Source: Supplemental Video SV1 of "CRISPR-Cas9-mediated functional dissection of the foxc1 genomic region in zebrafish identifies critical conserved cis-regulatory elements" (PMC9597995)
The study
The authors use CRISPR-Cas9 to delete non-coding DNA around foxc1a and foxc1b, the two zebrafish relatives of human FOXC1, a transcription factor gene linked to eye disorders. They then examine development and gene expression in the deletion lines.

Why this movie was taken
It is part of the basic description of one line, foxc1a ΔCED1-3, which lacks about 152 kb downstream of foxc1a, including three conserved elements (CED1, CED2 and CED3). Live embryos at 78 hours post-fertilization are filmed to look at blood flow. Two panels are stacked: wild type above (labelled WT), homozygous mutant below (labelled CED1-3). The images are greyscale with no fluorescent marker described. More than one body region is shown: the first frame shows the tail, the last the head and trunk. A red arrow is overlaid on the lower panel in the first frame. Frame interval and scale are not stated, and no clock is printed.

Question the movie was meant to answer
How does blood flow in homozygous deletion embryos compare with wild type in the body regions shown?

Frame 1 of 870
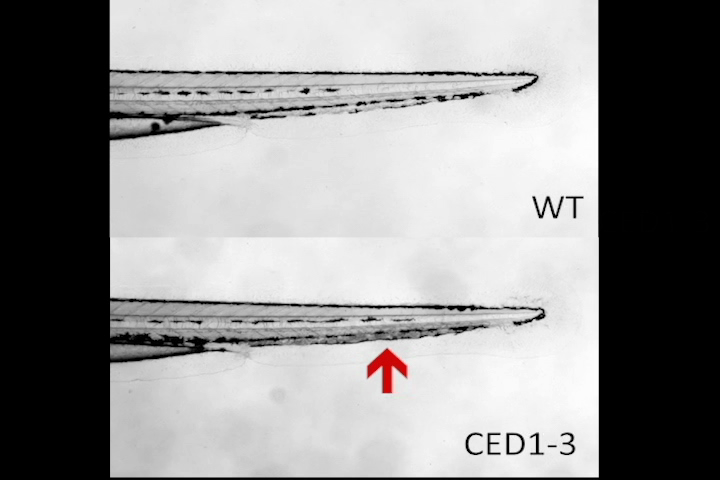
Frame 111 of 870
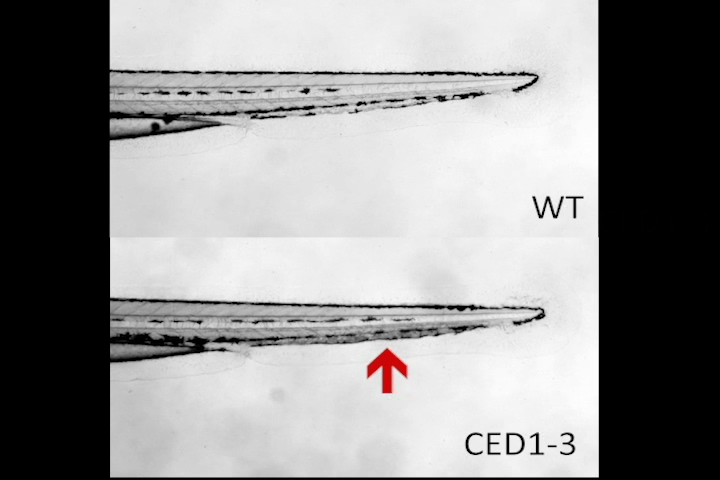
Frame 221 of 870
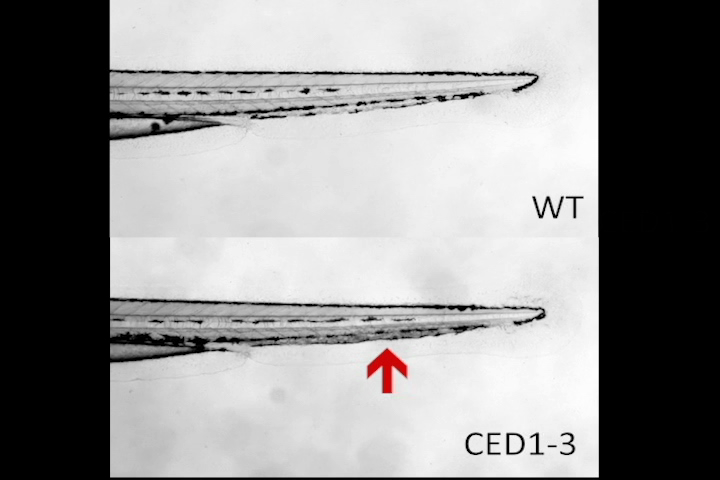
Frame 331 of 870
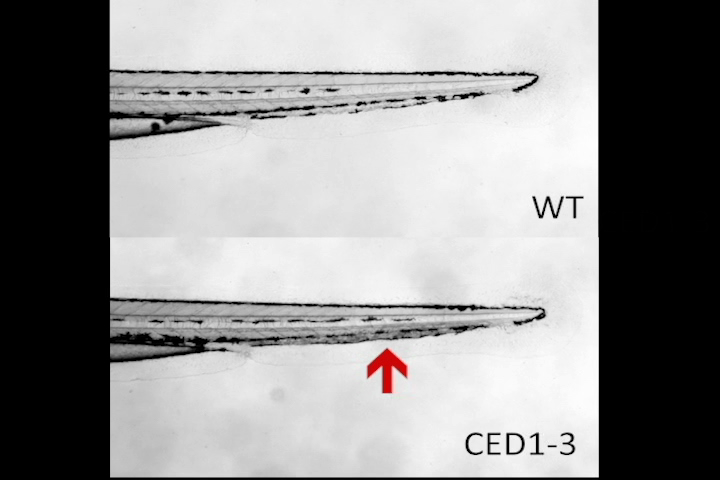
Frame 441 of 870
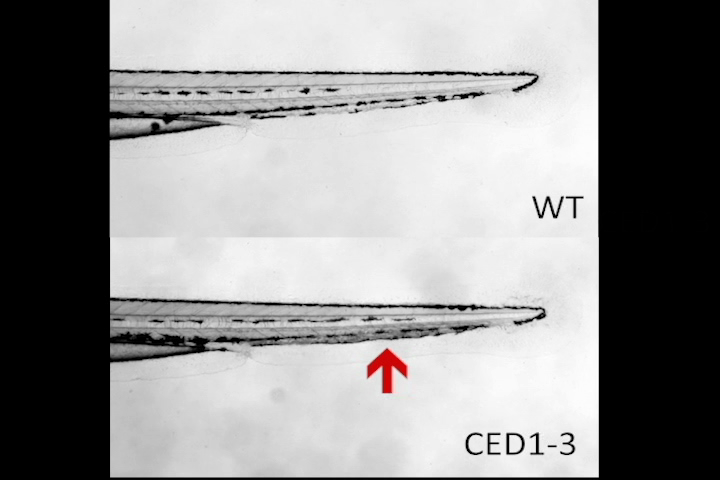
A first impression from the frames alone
A stable congested venous bed that is still exchanging its cells and may be widened. Frames: the ventral tail is darker, grainier and deeper than in wild type, with a slightly bowed lower edge. The grain drifts headward no more than about a quarter segment per beat near the arrow and faster toward the vent, while the band's darkness stays steady. Inference: inflow matches outflow, so this is standing congestion that developed before filming, in a dilated or poorly remodelled plexus, rather than progressive pooling or a clot. Enlarged haematopoietic tissue could add to the static part.

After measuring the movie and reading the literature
Slow, cell-packed tail vein in one foxc1a-deletion embryo
In the one filmed zebrafish embryo lacking 152 kb downstream of foxc1a, blood in the far tail vein creeps at about a tenth of the speed in the one wild-type fish and the vein looks packed dark with cells, yet the pattern keeps moving on and the tail is not clearly deeper.

Not tested, and not testable here: vessel lumen, cell identity, onset and cause. Everything below rests on one dCED1-3 fish, one dCED2-3 fish and one wild-type fish, because both movies reuse one wild-type recording.

The dCED1-3 tail vein is slow, dark and still flowing. Grain drifts headward at 0.2-0.4 px per kept frame around the arrow, where wild type moves at about 4, and at 1.5-1.7 near the vent, where wild type moves at about 6. The pattern at a fixed point has renewed by 20 kept frames, and mean darkness does not change over the clip (-1.4 grey, SE about 1.6). That excludes a fixed clot and visible progressive pooling while filmed. It does not show when the state began.

The band is truly darker: about twice the wild-type optical density after subtracting muscle, which corrects for a slightly darker panel. Even its brightest moments are darker than average wild-type vein. Stationary absorbers such as blood-forming tissue could supply part of this.

The widening claim does not hold up. Depth from aorta to lower edge is equal to or less than wild type in the two zones nearest the vent, equal within 0.4 px in two others, and 1.5 px greater in the zone beyond mid-tail. Lower-edge bowing is larger in the unpacked dCED2-3 tail, so it is not diagnostic. Motion does occupy more rows over most of the tail, though darker cells inflate that measure.

The added observation is a slow distal aorta. The crude transport index is about a third of wild type at the arrow and 57% near the vent. Reduced through-flow to the distal loop is therefore the best reading. A proximal artery-to-vein crossing could cause it, but no such vessel is seen, and ordinary drainage gives the same direction of change. Heart periods are close.

The dCED2-3 fish is intermediate in speed and slightly darker in the vein lane, agreeing with the authors' 'mildly reduced'. One fish per genotype cannot establish a dose series.

The paper reports the reduced flow and marks it with the arrow; the passages and figures examined do not describe packing, speed or gradient, and show vessels only in the eye. Red-cell accumulation in this plexus is known with slc39a5 loss, and slow tail flow with early return in atxb mutants. What remains is a measured new case of a known kind, of low to modest interest.

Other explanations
1. Proximal short-circuit from aorta to vein before the arrow (about 25% as a cause). FOR: aortic speed falls about three-fold or more while venous speed rises about five-fold over the same stretch; transport index rises 4.6-fold from arrow to vent, v 2.6 WT and 3.0 dCED2-3. AGAINST: normal intersegmental drainage has the same sign; WT aortic speed is aliased and unmeasurable; no connecting vessel resolved.
2. Dilated or unremodelled plexus (about 25% as contributor). FOR: more moving rows and 1.5 px extra depth in one zone. AGAINST: depth equal or smaller elsewhere; bowing greater in the unpacked dCED2-3 tail. Sideways width and lumen pattern untested.
3. Enlarged haematopoietic tissue as main darkness (about 15%). AGAINST: the dark texture moves and renews. FOR: even the brightest moments stay dark. No marker available.
4. Clot: below 3%, because the band moves; loose red-cell aggregation about 10%.
5. Weak heart (about 15% as contributor): periods 11.6 v 12.3-12.6 file frames; stroke volume not measured.
6. Display or focus artefact (below 5%): the mutant panel is somewhat darker (muscle OD 0.147 v 0.122); the doubling survives subtraction.
7. Mounting pressure or anaesthesia (about 10%): not testable. Fig. 3K appears to show the same embryo, so it is not independent.
These overlap and need not sum to 100%.

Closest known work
PMC9597995 (source, opened): same fish and same slowing, in words; packing, speeds and gradient not described in what I read.
PMC7653363 (opened), nearest for the phenotype: slc39a5 loss; red cells accumulate in the caudal vein plexus, heart rate and red-cell number normal, plexus angiogenesis reduced. Different gene, with red-cell reporters.
PMC8564058 (opened), nearest for the short-circuit rival: atxb mutants; cells flow slowly in tail veins and many return without reaching the tail; heart rate comparable; sac-like plexus at 36 hpf. Here the stage is 78 hpf and no clear widening.
PMC8594921 (opened): smarca5; red-cell clots in the plexus; here cells move.
PMC7912076 (opened): foxc1a null; blood flow observed until 72 hpf, pericardial oedema in 86%; stronger allele, no tail packing in passages read.
PMC8318303 (opened): reduced flow leaves extra caudal-vein loops, so plexus change can follow slow flow.
LEFT AS NEW: only the measured packing, gradient and slow distal aorta in one foxc1a regulatory-deletion fish.

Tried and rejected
Widening by depth: not clear. Bowed edge: first comparison used unmatched ranges; on a matched range dCED2-3 is more bowed than dCED1-3, so it does not mark congestion. Progressive pooling: no trend; small windows drift both ways, -4.7 and +3.7 grey. My earlier statement that dCED2-3 is slow without darkening was too strong: the whole ventral band is near normal (0.17-0.22 v 0.15-0.19) but the vein lane is about 1.4-1.8 times WT, so packing looks graded and I withdraw the dissociation. Pulsatility from speed traces: peak at 0.40 cycles per kept frame matches periodic near-repeated frames, discarded. WT aortic speed: halves disagree, aliased. Edge code failed twice before working. SV2 WT as a replicate: same recording.

